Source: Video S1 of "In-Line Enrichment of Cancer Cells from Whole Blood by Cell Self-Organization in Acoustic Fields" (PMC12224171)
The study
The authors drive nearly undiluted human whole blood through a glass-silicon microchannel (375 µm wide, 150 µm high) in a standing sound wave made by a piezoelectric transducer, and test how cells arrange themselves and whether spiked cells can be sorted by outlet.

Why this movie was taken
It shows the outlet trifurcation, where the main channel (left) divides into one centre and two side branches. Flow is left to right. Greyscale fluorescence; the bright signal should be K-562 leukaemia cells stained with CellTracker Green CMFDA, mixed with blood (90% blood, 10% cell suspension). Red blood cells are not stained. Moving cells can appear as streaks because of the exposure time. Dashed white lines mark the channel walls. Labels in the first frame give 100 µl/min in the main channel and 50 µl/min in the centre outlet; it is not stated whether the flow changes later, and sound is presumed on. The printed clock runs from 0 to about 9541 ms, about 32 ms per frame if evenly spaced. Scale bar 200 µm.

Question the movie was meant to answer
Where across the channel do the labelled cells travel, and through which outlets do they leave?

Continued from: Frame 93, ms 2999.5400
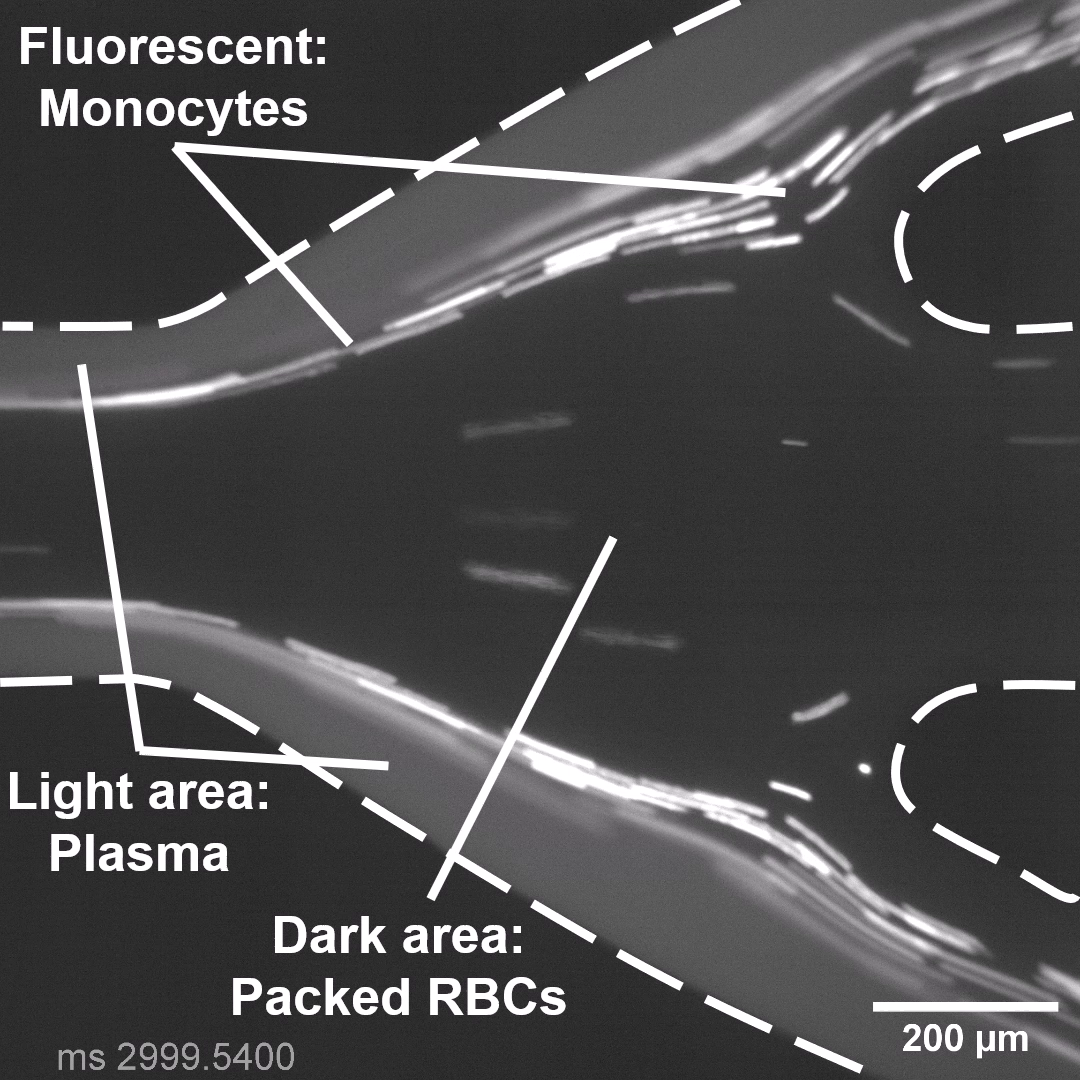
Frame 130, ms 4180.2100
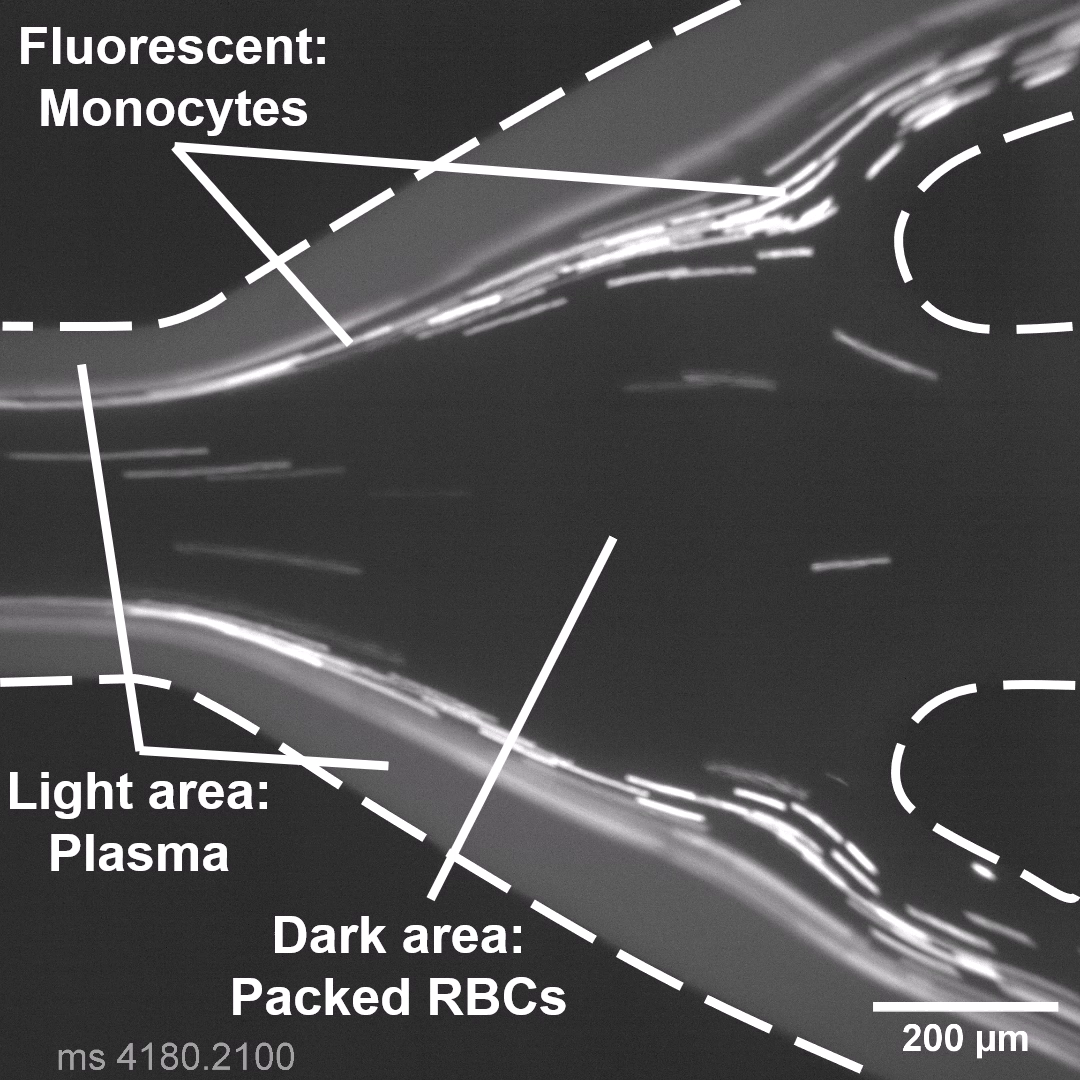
The sorting stays steady, but the two dividers now seem to leak unequally. The upper tip was occupied in most exposures, by up to three K-562 cells; several were on its core side, and a streak there now slants into the centre outlet. The lower divider also released cells core-ward, but in fewer exposures, and many of its slow, bright cells took the side-branch face, as one does now. Probably the upper lane sits slightly closer to its dividing streamline, because the branches draw unequal flow or the core is slightly off-centre, though the counts are small.

The blurred band in the upper plasma brightened briefly without a matching surge in the sharp lane, and was modest when that lane was densest. This favours out-of-focus cells, probably at another depth and nearer the wall, over reflections.

Several faint cells are now entering within the core, so exclusion remains incomplete. Their roughly 180–210 µm streaks, against about 85 µm for one near the centre outlet, fit slowing as the channel widens.

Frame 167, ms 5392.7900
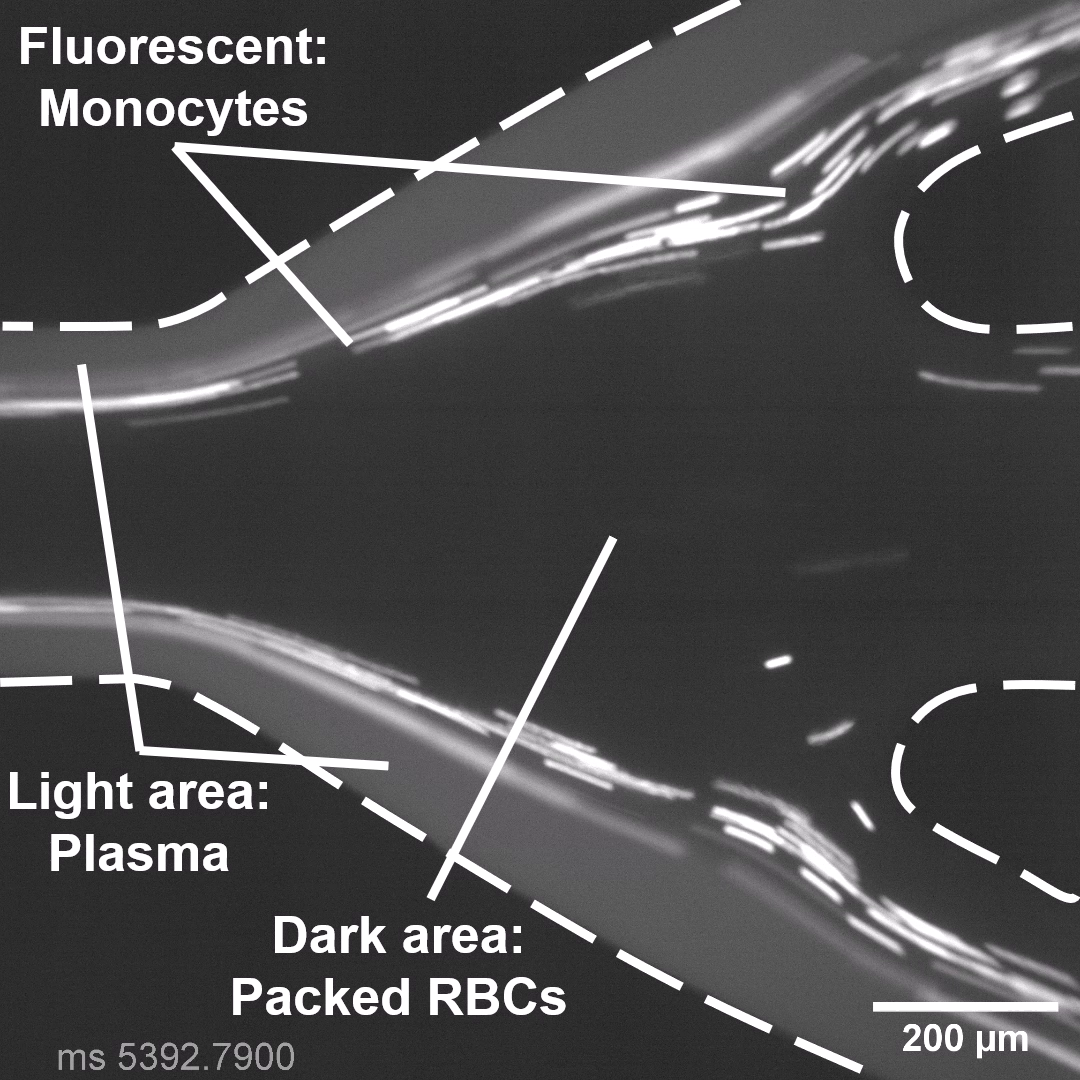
The sorting stays steady, and in this interval the lower divider leaks about as often as the upper one: bright cells tilted core-ward above it in most sampled exposures, and several rounded its tip. The upper tip released cells in bursts, with several near-stalled dots there earlier and none now. Leakage at either divider therefore probably depends on when fringe cells happen to arrive.

The lower split shows the flow dividing directly. Two slow cells lie on either side of the tip, about 95 µm apart, leaving short streaks, one tilting toward the centre outlet and the other toward the side branch. Slowing, spreading flow has probably turned a smaller difference in lateral position upstream into opposite fates.

The core is nearly empty of visible cells at its entrance, though several were entering a few hundred milliseconds ago, so core leakage is intermittent too. Both lanes have gaps, yet cells on either side keep to the boundary, suggesting that each cell is positioned by acoustic force and the red-cell core rather than by crowding among labelled cells.

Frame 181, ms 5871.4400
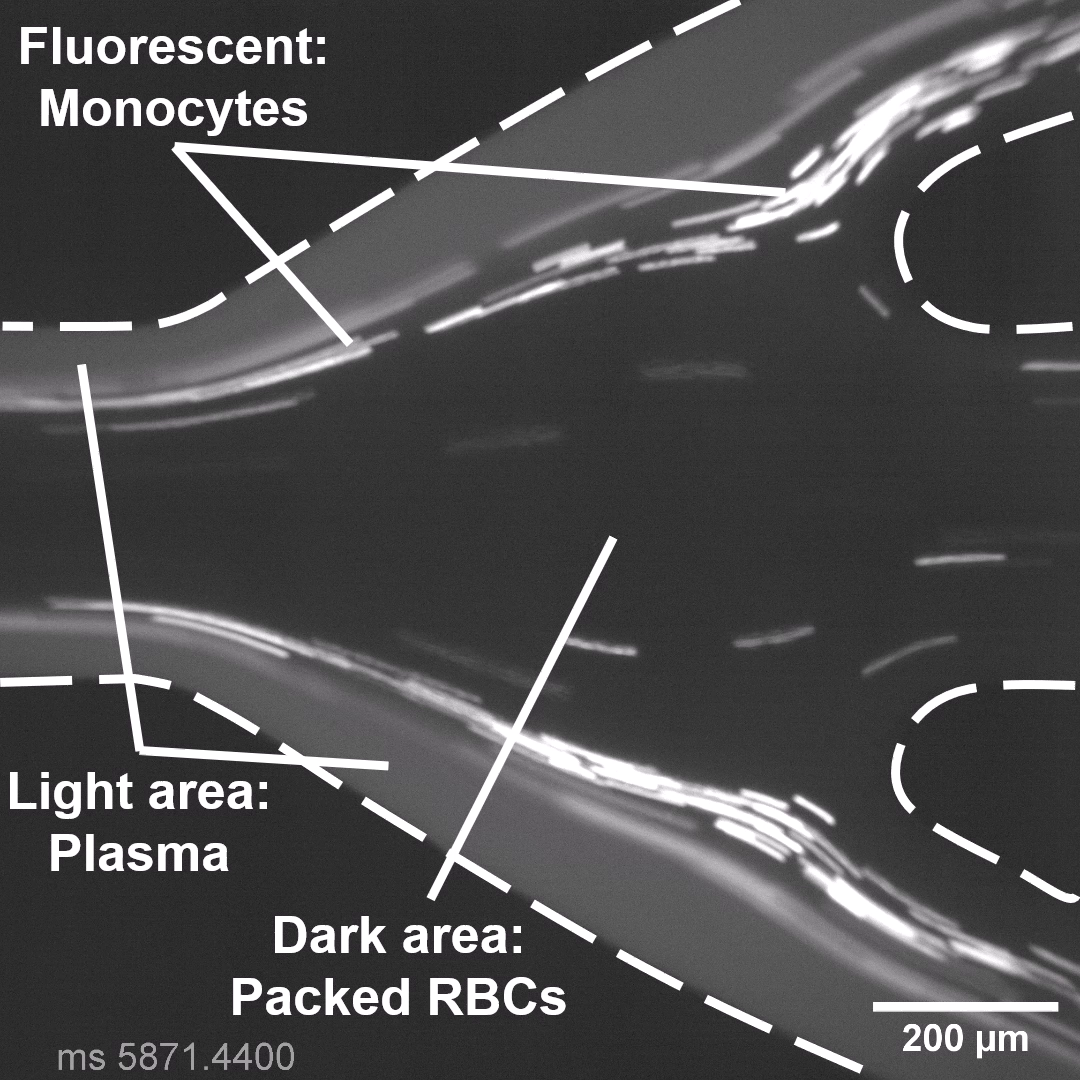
The sorting holds, with most K-562 cells still leaving in the two boundary lanes, while the core has refilled with scattered cells. About ten are now visible across it, several already in the centre outlet, so core leakage comes in pulses set by which cells enter, not by a failing lane.

One bright cell tests the depth idea. Probably the same cell crossed the core over about 160 ms, covering roughly 460 µm at about 3 mm/s and leaving short streaks. Mottled neighbours left streaks around 100 µm, so they probably move several times faster. The labelled 100 µl/min, spread over the widened channel, gives about 11–15 mm/s on average, so this cell is far too slow for mid-depth and probably lies close to the viewed surface.

It drifted outward as the channel widened, then slightly inward, following the flow without visible expulsion from the core. At the upper divider, a streak now rounds the tip core-ward; above the lower one, two tilt toward the centre outlet.

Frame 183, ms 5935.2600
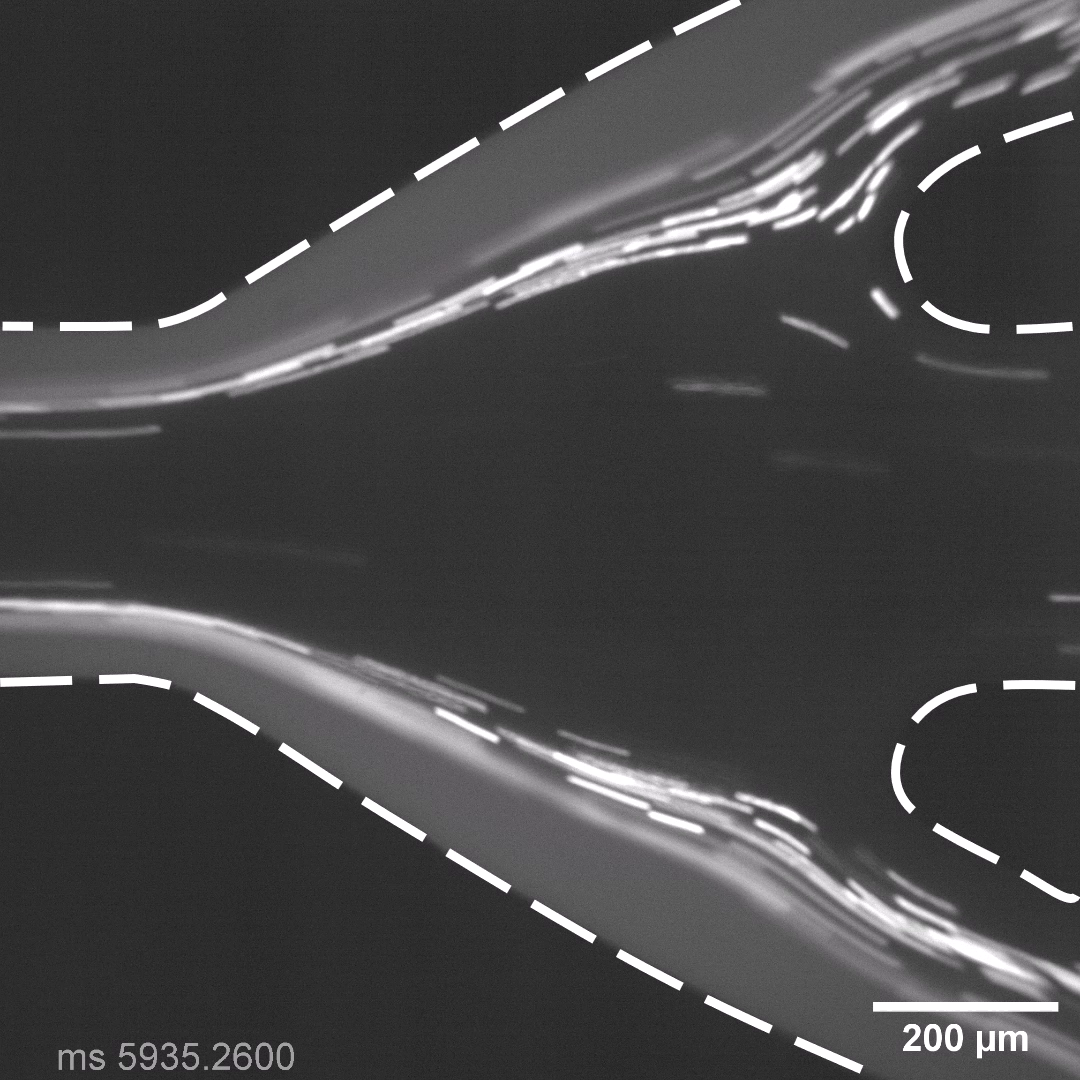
The sorting holds, and the brief passages here link a cell's tilt to its outlet. Near the upper tip, two bright K-562 cells probably sat about 30 µm apart: the core-side one moved about 80 µm and is rounding into the centre outlet, while its neighbours sped into the side branch. Above the lower divider, three inward-tilted cells appear to have entered the centre outlet within about 60 ms, leaving that region empty, so the leak came as another short pulse.

One of those cells was bright yet moved at about 7–9 mm/s, more than twice as fast as the slow, bright cells near the viewed surface. Bright cells therefore probably span several depths, and brightness alone does not give a cell's depth.

The blurred band in the lower plasma brightened as the sharp lane beside it thinned downstream, again favouring out-of-focus cells over reflections.

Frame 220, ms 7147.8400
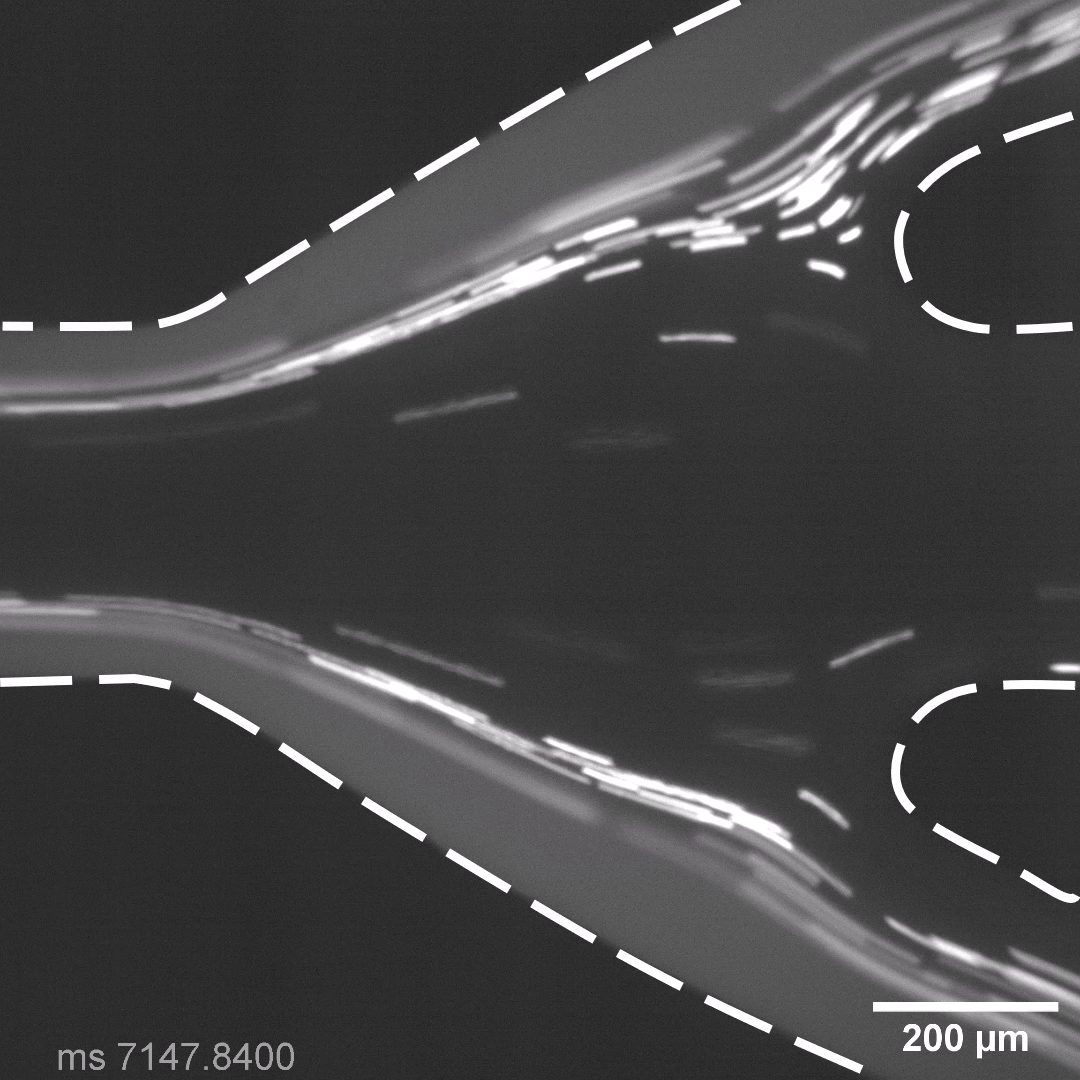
The sorting holds, with most K-562 cells still leaving by the side branches, and the interval shows where the leaking cells come from. Those visible in the core at its entrance ran mostly within about 55 µm of a boundary lane; a few were deeper, but the core's midline stayed nearly empty. Probably these cells are incompletely pushed out of the packed red cells, although the core could hide others.

Cells nearest the lanes lie close to the dividing streamlines. The upper tip released two clear bursts, at about 6600–6700 and 6890–7050 ms, when several near-stalled bright cells rounded it into the centre outlet. At the lower divider, cells passed along the side-branch face, then another rounded the tip core-ward. Now one bright cell above that tip tilts toward the side branch while another farther core-ward heads into the centre outlet. At the upper split, neighbours about 45 µm apart likewise tilt oppositely.

The blurred plasma bands break into separate segments with gaps that do not match the sharp lanes, again favouring out-of-focus cells over reflections.

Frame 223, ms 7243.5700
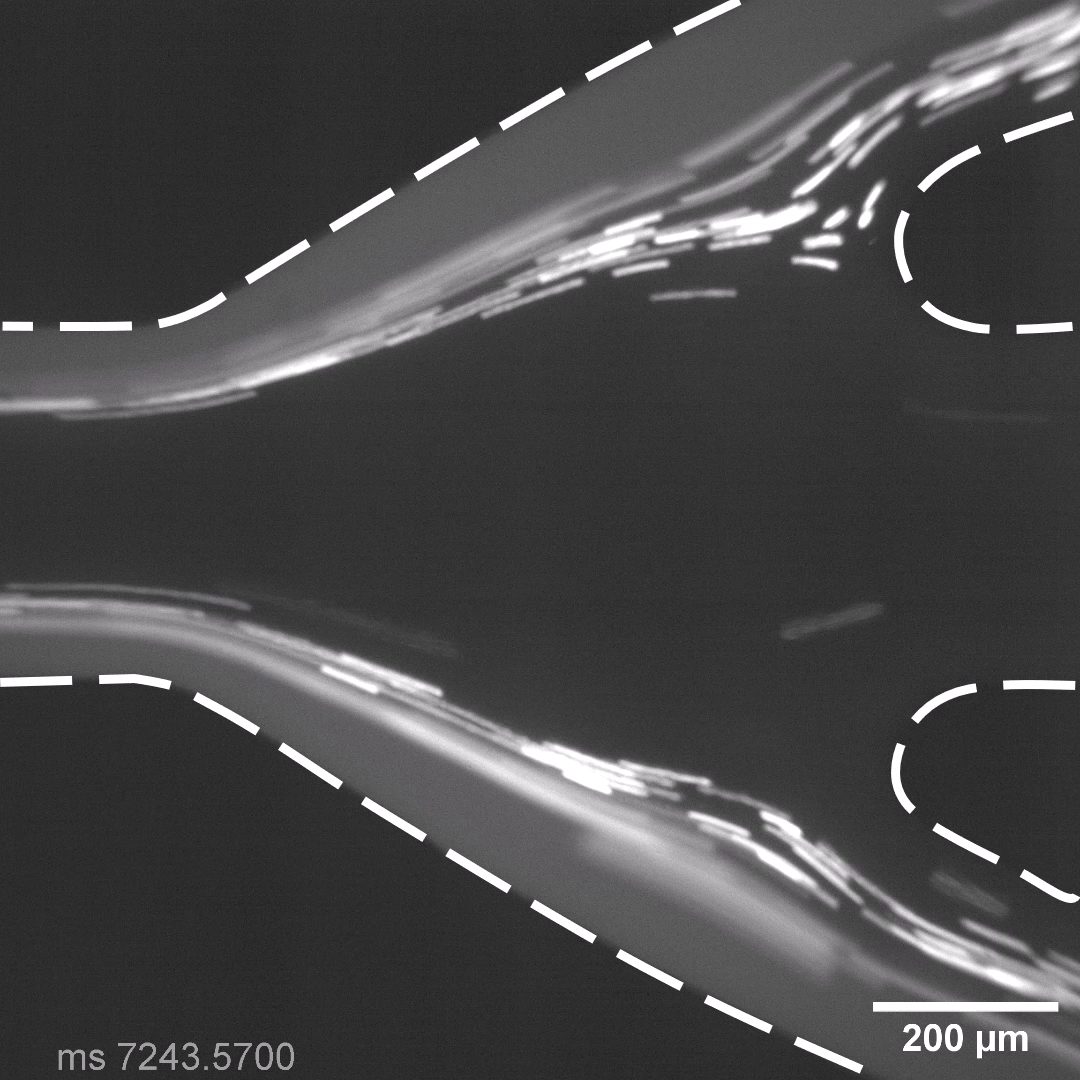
The sorting holds, and two K-562 cells at the lower divider now bracket the dividing streamline. One bright cell passed above the tip and about 30 ms later was rounding it core-ward. Close to the same point, a mottled cell only about 25 µm nearer the lane followed, tilted outward, and is probably the one now in the dark layer inside the side branch. If so, a displacement of about two cell widths decides the outlet, though their depths may differ. That mottled cell also supports the idea that some of the red-cell core is peeled into the side branches.

At the upper tip, one inward-tilted cell appears to have entered the centre outlet, whereas a later near-stalled one probably turned into the side branch, where a short streak now climbs the divider.

The core has nearly emptied, so this leakage pulse has passed while both lanes stayed full. The lower blurred plasma band brightened and broadened, probably from out-of-focus cells arriving together.

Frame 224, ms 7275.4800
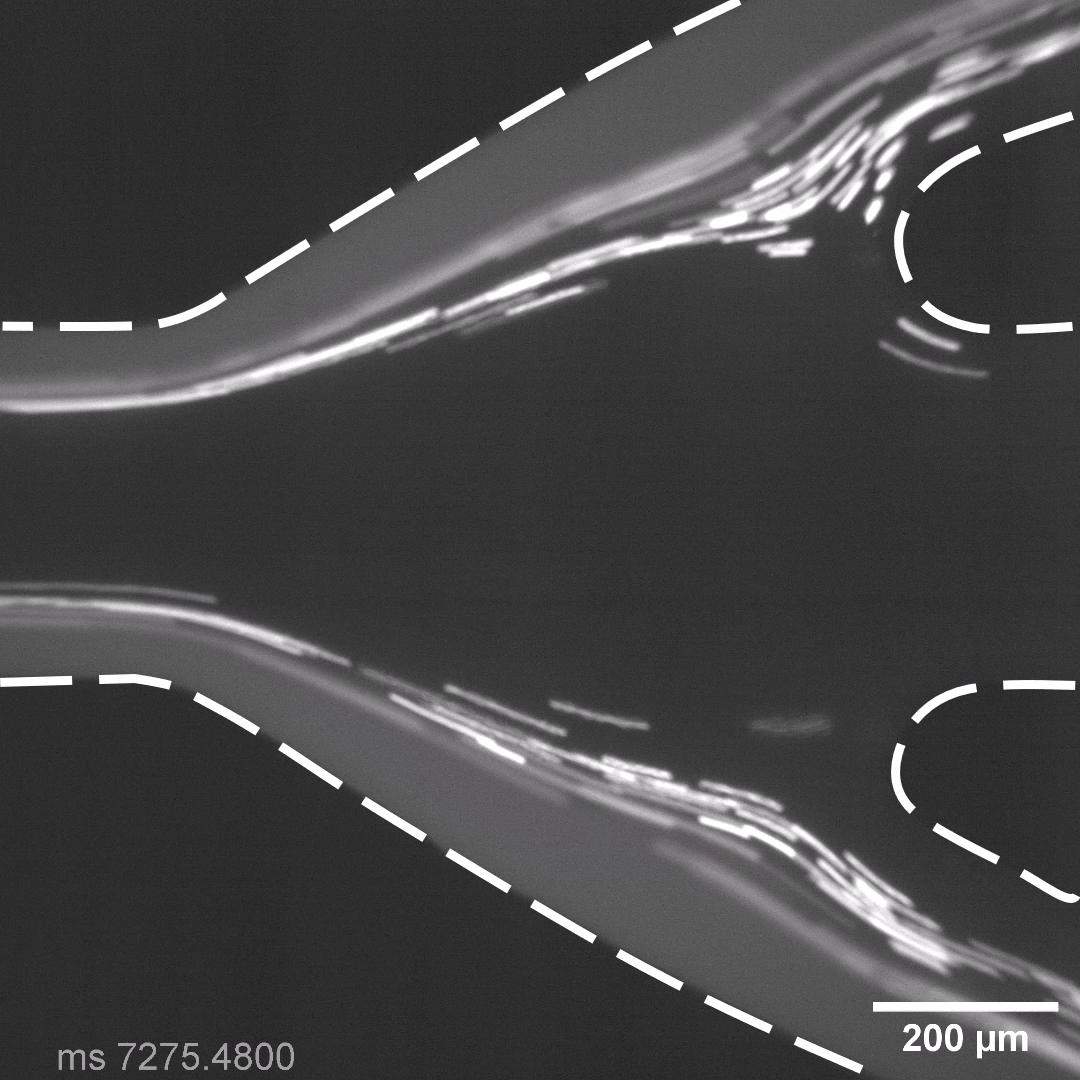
The sorting holds, and this interval completes several choices at the upper divider. Two K-562 cells on the core side, previously tilting inward or running nearly level, are probably the pair now curving beneath that divider into the centre outlet. About 25 µm nearer the lane, an outward-tilted cell apparently went the other way, as did the near-stalled one, since only side-branch-bound streaks remain at the tip. That matches the roughly two-cell-width margin at the lower divider.

If these matches are right, each cell travelled about three times its streak length between frames, implying an exposure near 10 ms. Lower-lane streaks at the entrance, over 230 µm long, would then mean above 20 mm/s, plausible for the labelled 100 µl/min.

Leakage is restarting below: two crisp cells run just inside the lower lane, and a mottled one, almost level above the tip, remains undecided. The lower blurred plasma band has faded within one frame, fitting a passing group of out-of-focus cells.

